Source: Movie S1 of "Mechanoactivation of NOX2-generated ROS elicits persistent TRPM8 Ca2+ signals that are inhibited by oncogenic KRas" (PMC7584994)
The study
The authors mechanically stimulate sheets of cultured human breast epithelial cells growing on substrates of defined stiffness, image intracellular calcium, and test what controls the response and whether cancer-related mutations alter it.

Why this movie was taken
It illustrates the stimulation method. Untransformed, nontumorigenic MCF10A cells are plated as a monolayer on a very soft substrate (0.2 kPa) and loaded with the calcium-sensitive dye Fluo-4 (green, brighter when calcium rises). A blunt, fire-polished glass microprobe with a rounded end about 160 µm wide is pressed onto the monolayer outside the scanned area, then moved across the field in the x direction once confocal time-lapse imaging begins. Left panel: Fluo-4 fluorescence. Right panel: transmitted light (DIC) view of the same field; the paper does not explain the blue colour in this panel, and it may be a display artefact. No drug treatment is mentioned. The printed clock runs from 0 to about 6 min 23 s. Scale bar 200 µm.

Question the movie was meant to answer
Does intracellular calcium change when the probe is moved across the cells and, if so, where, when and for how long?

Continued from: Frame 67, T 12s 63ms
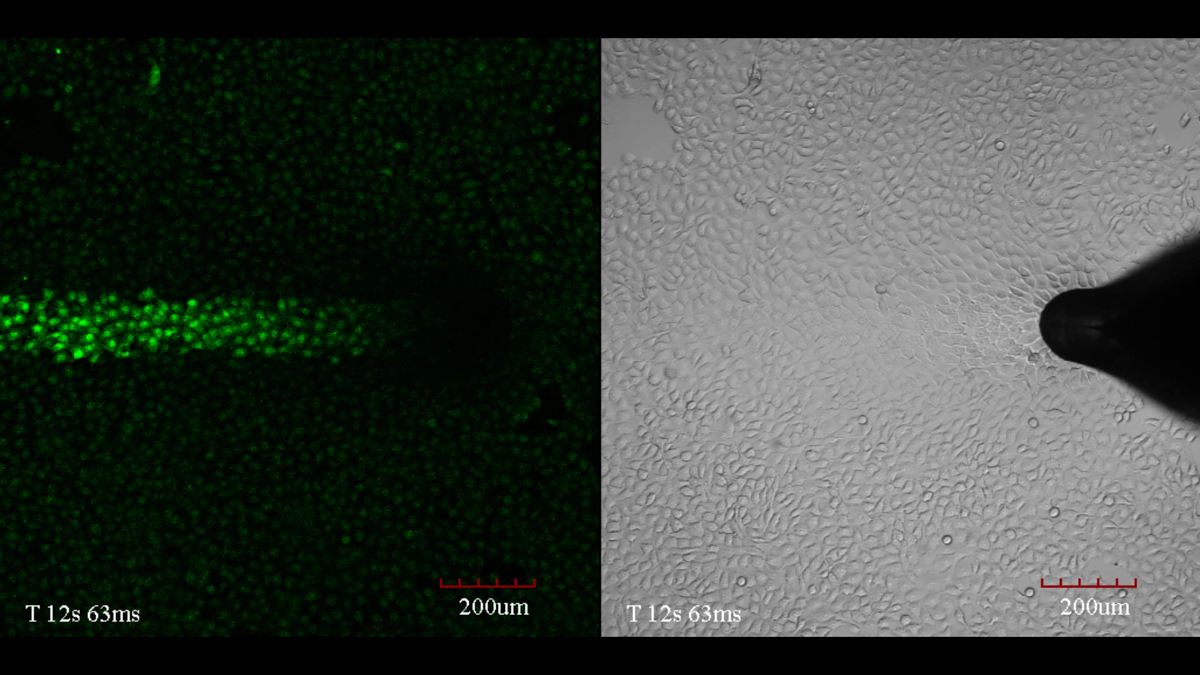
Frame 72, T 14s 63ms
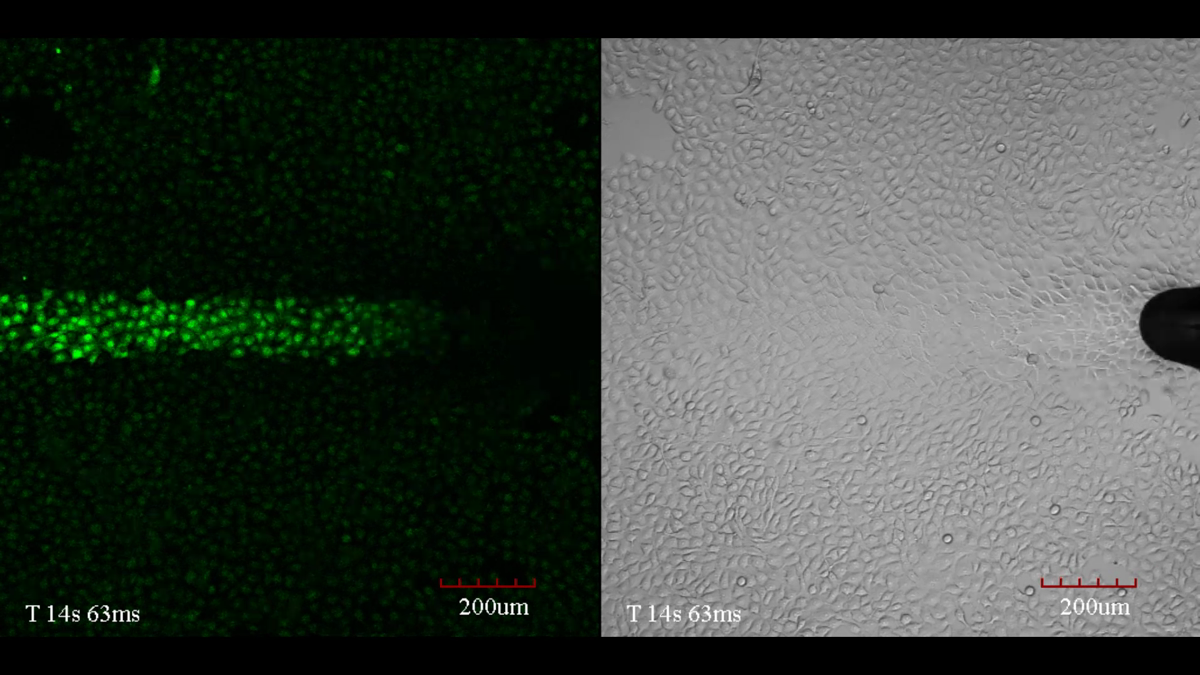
The touched MCF10A cells go on raising calcium after the glass has passed, but the newest part of the response now trails farther behind. Over 2 s the tip advanced about 210 µm while the Fluo-4 front advanced only about 120 µm, ending roughly where the tip's rear edge stood at 12 s. Onset there therefore lags the departure of the glass by about 2 s, and first contact by longer still, so the response does not keep strict pace with the tip. The delay may vary with local strain, or cells still drawn out behind the tip may hide their first rise by sitting out of focus, as the Fluo-4-dark zone around them suggests.

The dark rounded body at the trailing edge has stayed in place as the tip left, arguing against a freely dragged fragment, although a loosely attached or injured cell remains possible.

Cells faint at 12 s have brightened and earlier-touched ones remain high. The flanks are still near baseline, so spread to neighbours is not evident even where the touched cells have been bright for about 8 s.

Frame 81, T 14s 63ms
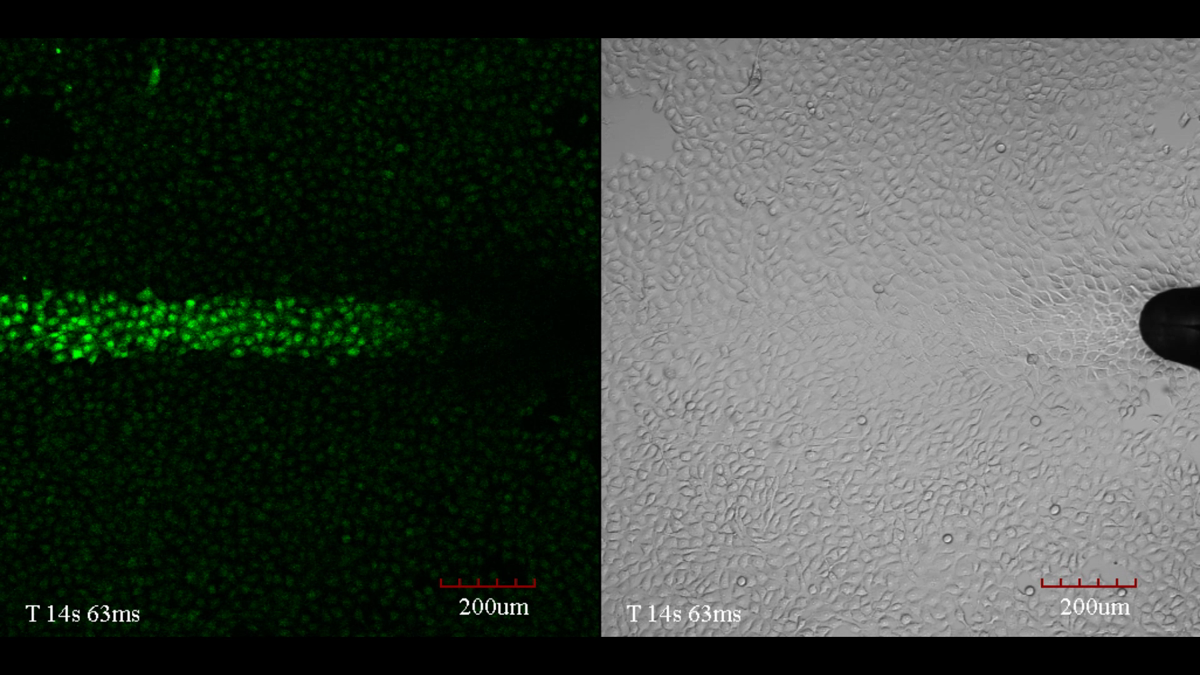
The MCF10A sheet shows no new response. The clock still reads 14 s 63 ms, so this is the same scan held on screen, and it cannot show whether the delayed cells behind the tip are about to light up.

The scan does show how well the sheet holds together under load. Cells within about 200 µm behind the glass are drawn into a pattern converging on the tip, with outlines still meeting and no obvious gaps opening between them. Cell-cell junctions, probably cadherin-based, and attachment to the gel therefore seem to survive the pull and spread it over several cells. The pulled zone is also somewhat wider than the Fluo-4 strip left farther back. If earlier flanking cells were pulled similarly, tension passed on through neighbours is not enough to raise calcium, which again points to direct contact or the strongest strain as the trigger.

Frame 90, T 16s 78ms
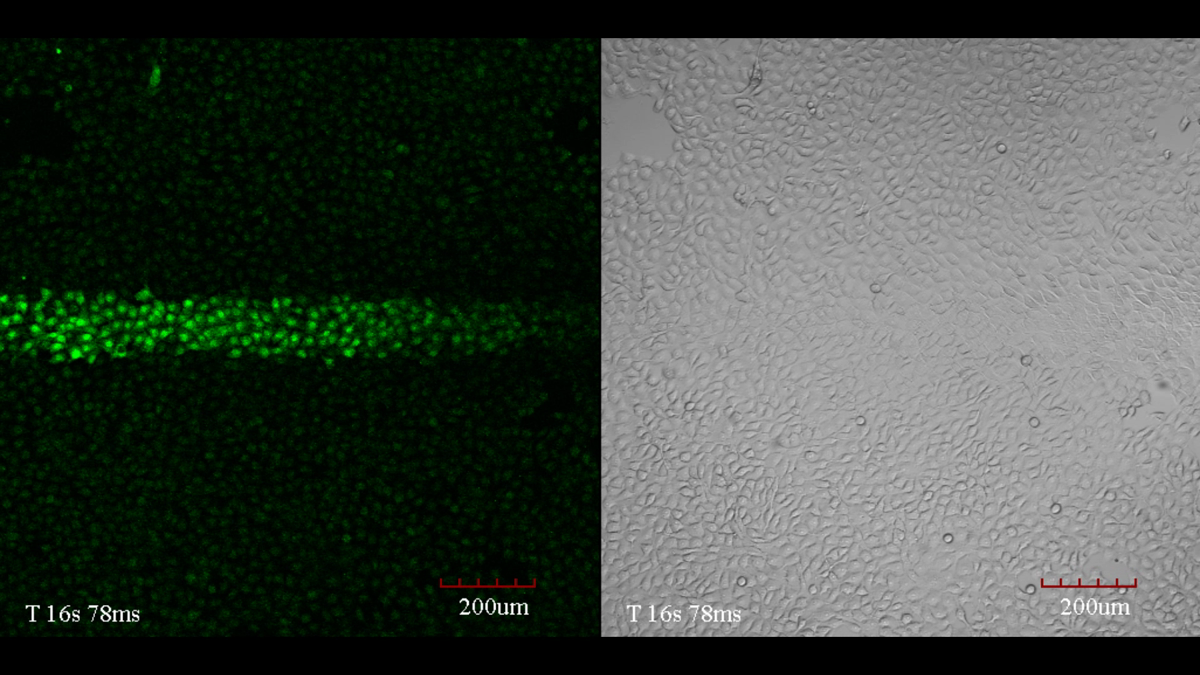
The MCF10A cells most strongly pulled behind the glass have begun to recoil and switch on, so their late response was a delay, not a failure. As the tip left the field, the Fluo-4 front advanced about 230 µm, faintly reaching where the tip's rear edge stood at 14 s. Onset there came within about 2 s of the glass leaving, and defocus in the stretched zone may have hidden an earlier start.

The sheet springs back elastically: the converging outlines have largely relaxed, a rounded cell beside the track shifted about 13 µm away from the departing probe, and no tear opened. Cells nearest the exit are still distorted.

Flanking cells that were visibly pulled at 14 s are now mostly back in focus at near-baseline Fluo-4, strengthening the view that moderate tension and its release are insufficient, while direct contact or the strongest strain triggers calcium. Earlier-touched cells stay bright without obvious clearance, roughly 10 s after their own rise.

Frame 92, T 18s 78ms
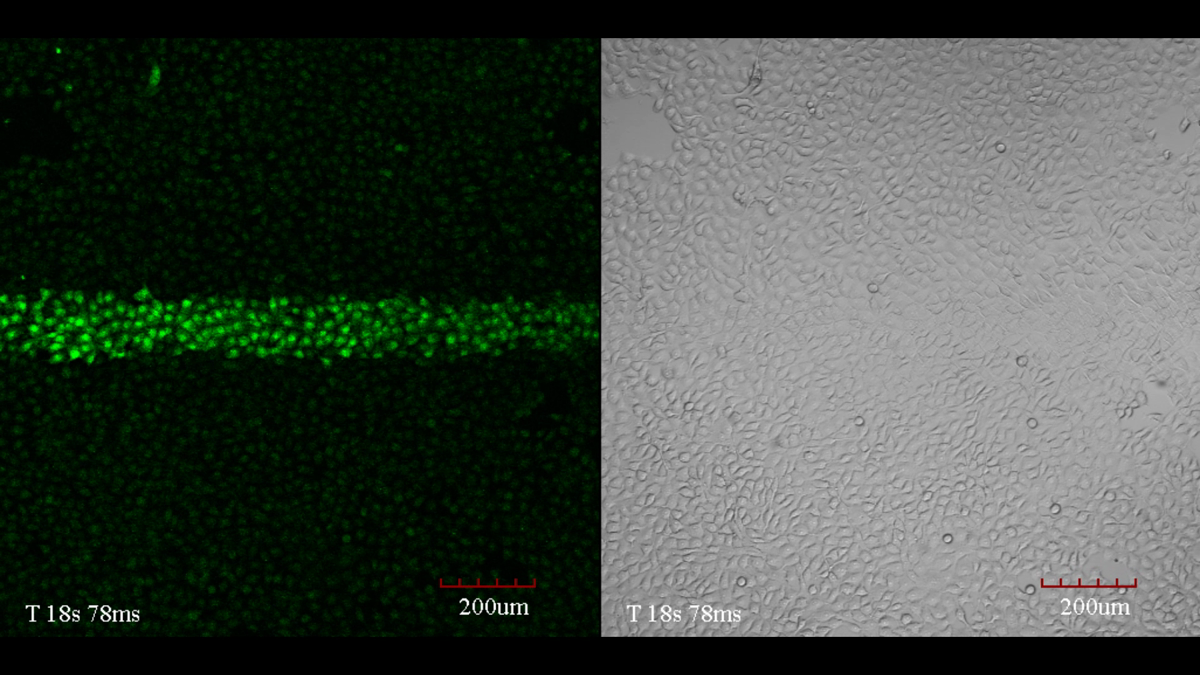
The MCF10A cells complete the response along the whole visible track, with calcium still rising after the glass has left. The last touched cells, faint or near baseline at 16 s, are now clearly lit in Fluo-4 right up to the field's edge, and those just behind them have brightened further. The rise therefore outlasts contact, as expected if channels stay open or IP3-driven ER release continues, although the sheet is still moving: rounded cells near the exit shifted another 5 to 10 µm away from the departed probe, and some cells there remain drawn out. Continuing recoil could add stimulus or bring cells back into focus.

The newest part of the strip is slightly narrower than the older part and appears to fill out at its margins as it brightens. Cells at the edge of contact, probably less strained, may rise later or more weakly; limited spread by about one cell is also possible. Beyond that, the flanks stay near baseline, and the earliest-touched cells show no clear recovery.

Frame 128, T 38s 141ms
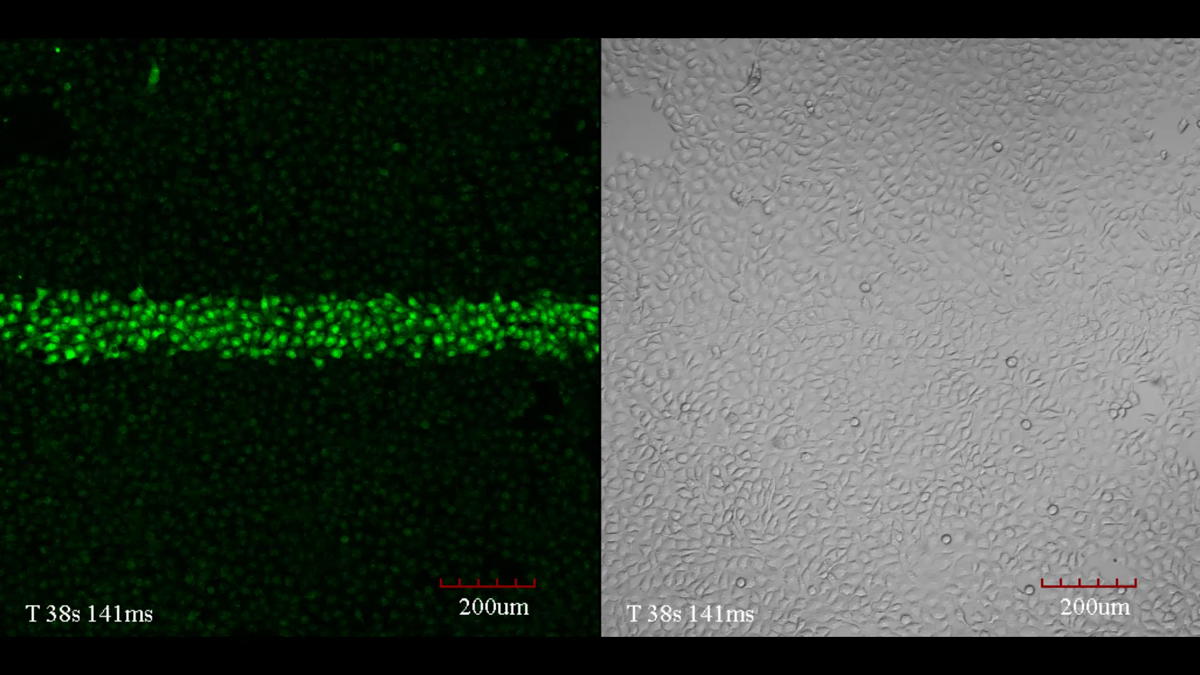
The touched MCF10A cells settle into a sustained high-calcium state along the whole track. Cells nearest the probe's exit brighten quickly until about 22 s, then more slowly, and by 38 s roughly match those touched earlier, so onset takes seconds. Fluo-4 shows no obvious decline even in the first-touched cells, bright for about 30 s. In many cells, store release alone fades over tens of seconds, so continued entry (stretch-gated or store-operated) or ongoing IP3 signalling probably opposes the pumps; dye saturation could hide an early decline.

The sheet and gel recoil more slowly still: rounded cells by the track creep another 15 to 20 µm away from the departed probe, cells farther off move less, and the drawn-out outlines mostly relax. Calcium stays high as this distortion fades, so it does not seem to need visible stretch.

The strip has not widened appreciably in 20 s, arguing against even slow recruitment of neighbours.

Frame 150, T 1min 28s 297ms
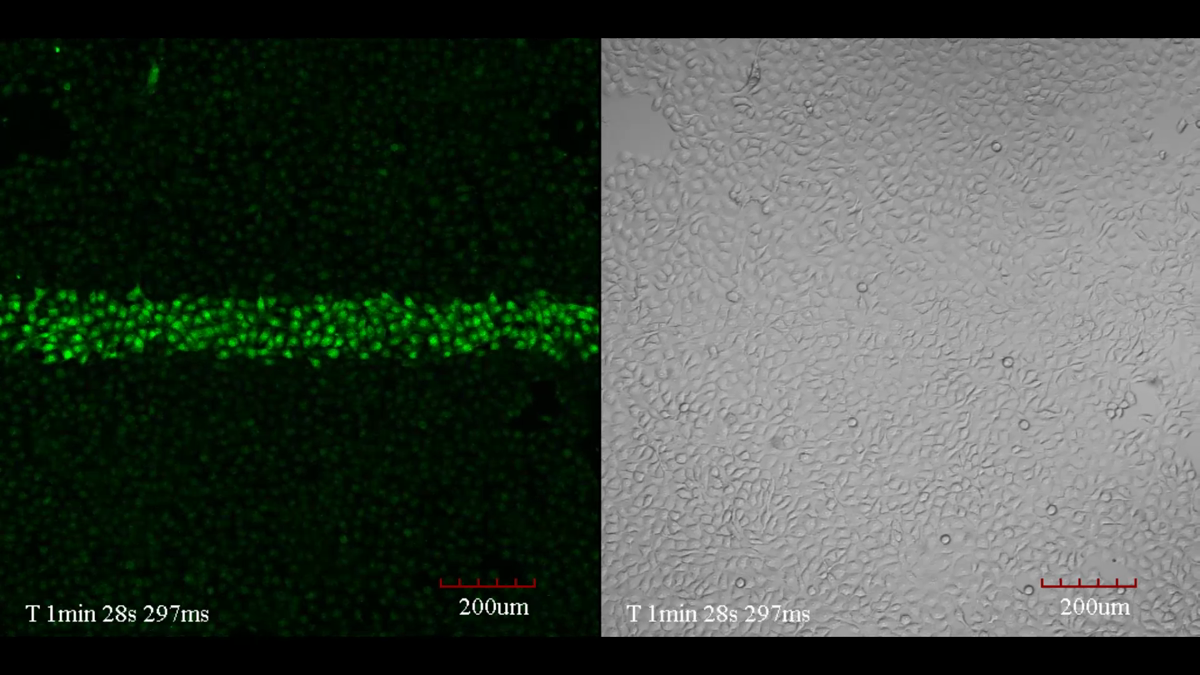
The touched MCF10A cells hold their calcium high for well over a minute, but recovery has begun. Fluo-4 above baseline falls by about 15% along the whole track over these 50 s, about equally in the earliest- and latest-touched parts and in both the bright cell centres and the spaces between. The untouched flanks do not dim, so a change of focus or illumination across the field is unlikely; this probably means pumps are starting to outpace calcium supply, although bleaching or dye loss confined to the bright cells is possible. The same cells stay bright from scan to scan with no obvious oscillations, so a slowly sagging plateau fits better than repeated store-release spikes. Continued entry probably supports it, but slow clearance, or leak through small membrane wounds, remains possible. Widespread large ruptures are unlikely, since most cells retain dye.

The gel and sheet are almost relaxed: rounded cells near the track creep only another 4 to 8 µm, much more slowly than before. The plateau thus outlasts most of the visible strain. Flanking cells remain at baseline, so even prolonged high calcium next door does not recruit them.

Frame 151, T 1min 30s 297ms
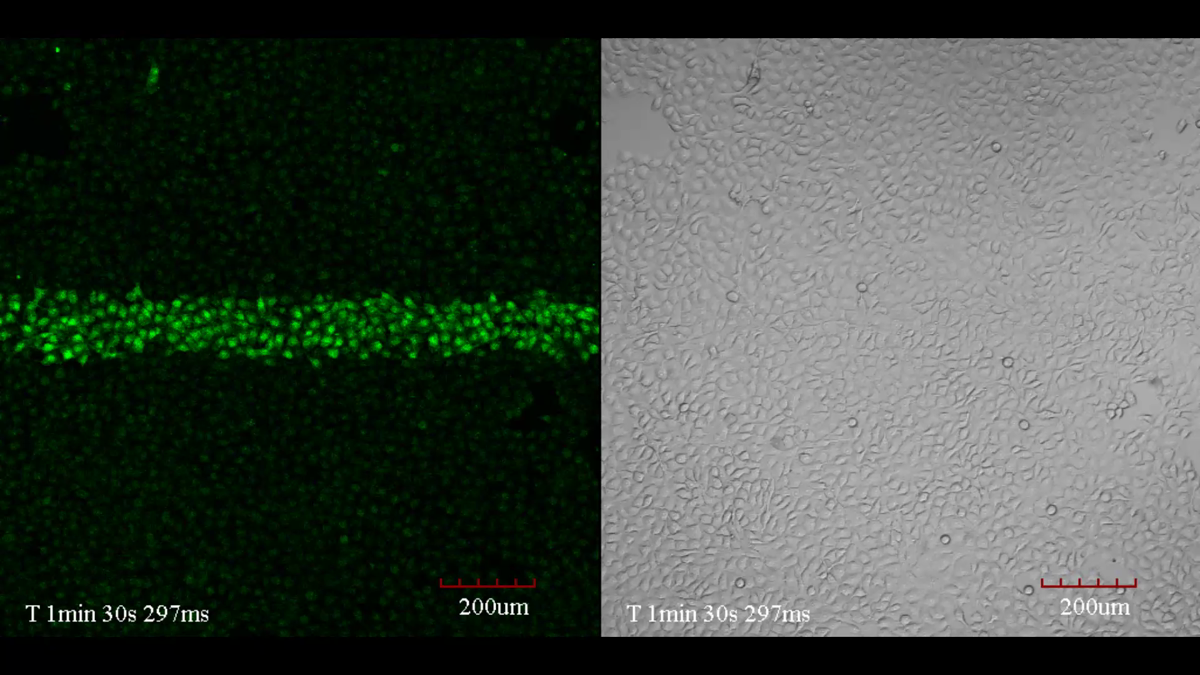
The MCF10A sheet shows no clear change over these 2 s. The same touched cells stay bright in Fluo-4, the flanks stay near baseline, and the rounded cells beside the track hold their positions, so the remaining recoil is too slow to see on this timescale. Any slight dimming is no larger than scan-to-scan variation and is not evidence of recovery. At onset, cells brightened clearly within a similar 2 s interval, so calcium supply and removal must now be close to balanced, unless dye saturation hides a slow decline.

The isolated bright patch near the gap, which the probe never crossed, is still lit after 90 s. It coincides with a clumped, irregular structure in the transmitted view, so piled-up, damaged or dye-overloaded cells are more likely there than a brief spontaneous calcium spike, though prolonged activity cannot be excluded.

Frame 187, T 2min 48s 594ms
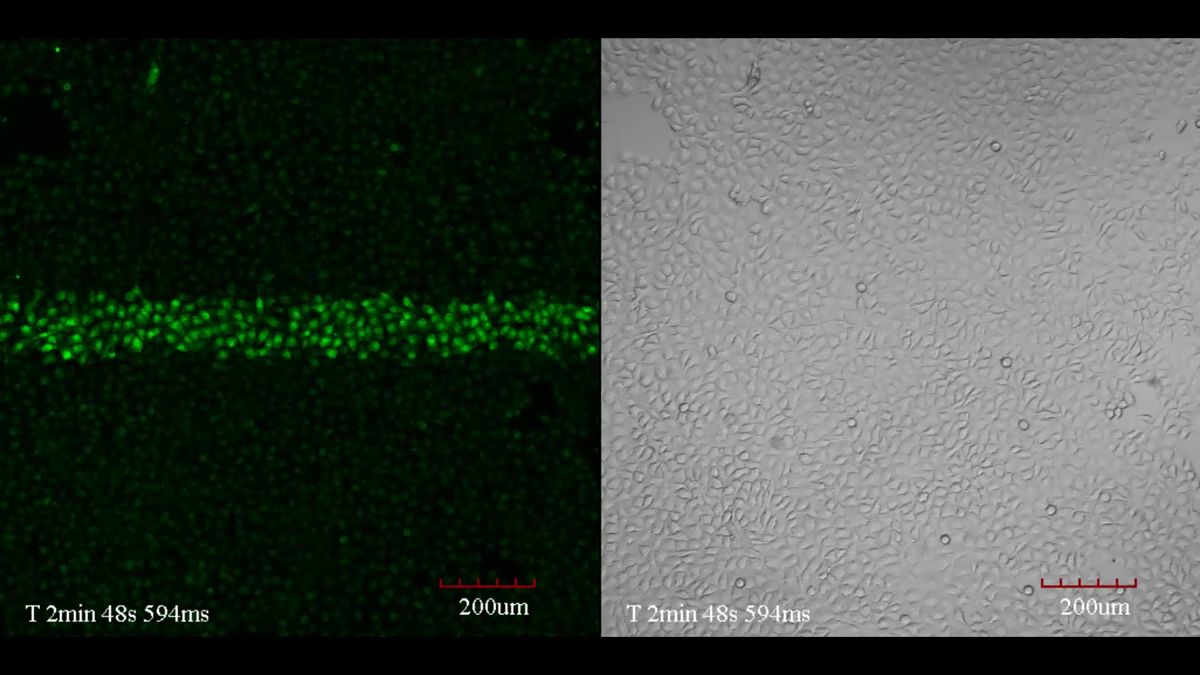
The touched MCF10A cells still hold calcium well above their neighbours more than two and a half minutes after contact, but recovery is clearly under way. Fluo-4 above baseline along the track falls by about a quarter over these 78 s, while the untouched flanks and the isolated bright patch do not dim. Simple bleaching or focus drift is therefore unlikely, and a real fall in calcium is the best reading, although slow loss of dye from touched cells would look similar.

Recovery is not even. Cells along the track's margins lose about a third or more of their excess signal, against less than a quarter along its centre line, so the bright strip begins to narrow. Margin cells were probably strained less and left with a weaker calcium supply. Individual cells fade gradually, with no clear oscillation, as expected if pumps slowly overtake continued entry through store-operated or stretch-activated channels; a slow membrane leak is not excluded. One cell at the track's edge rounds up, perhaps from injury or division.

Rounded cells beside the track creep only about 1 to 3 µm, so ongoing recoil is unlikely to sustain the signal. Flanking cells are still not recruited.

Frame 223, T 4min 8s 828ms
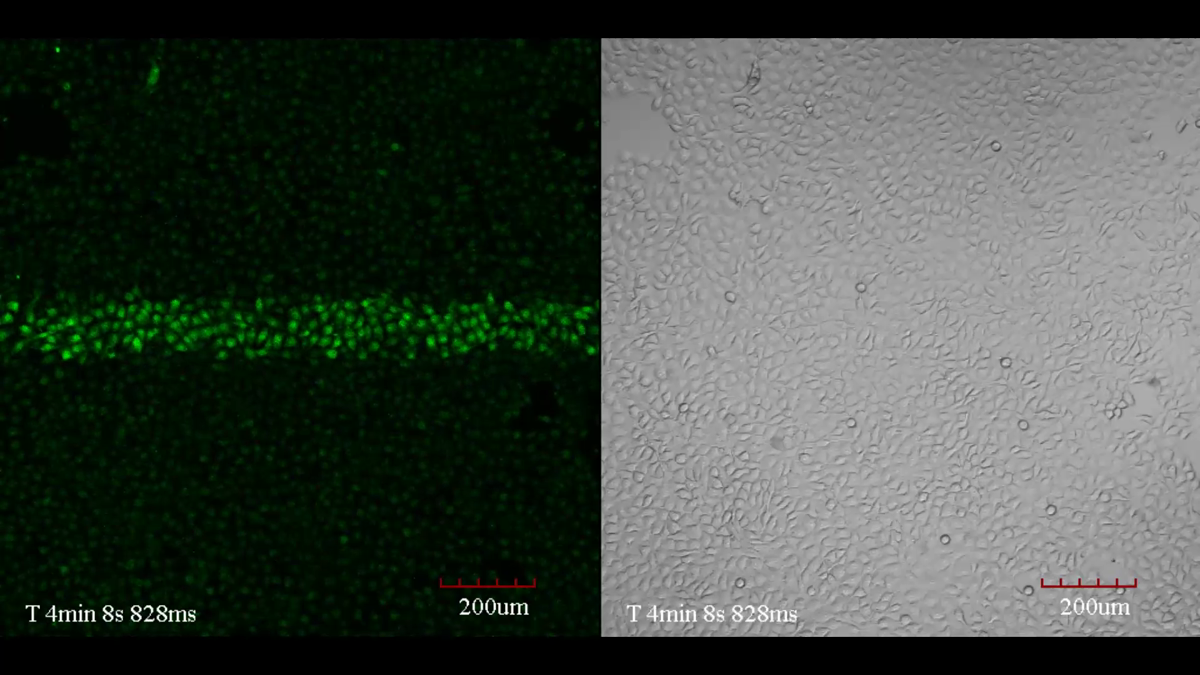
The touched MCF10A cells keep clearing calcium, more slowly now, and four minutes after contact most remain far above their neighbours. Fluo-4 above baseline along the track falls by roughly another sixth over these 80 s, bringing it to a little over half of its peak. The untouched flanks and the isolated bright patch do not fade, which makes a real fall in calcium more likely than bleaching.

The margins recover ahead of the centre: edge cells lose about 20 to 35% of what excess they had left, the centre line about 12%, and a few edge cells now approach baseline. The lit strip is therefore narrowing, not spreading, and no cell fires again.

Rounded cells beside the track move by less than 1 µm, so the signal persists with almost no visible mechanical input. Piezo channels often inactivate rapidly, although those of native endothelium can stay active under sustained force (PMC7539531), and small membrane wounds commonly reseal within about 30 s (PMC4814109). A process that outlasts the stimulus, such as store-operated entry or a slowly closing channel, is therefore probably opposing the pumps. Neighbours are still not recruited.

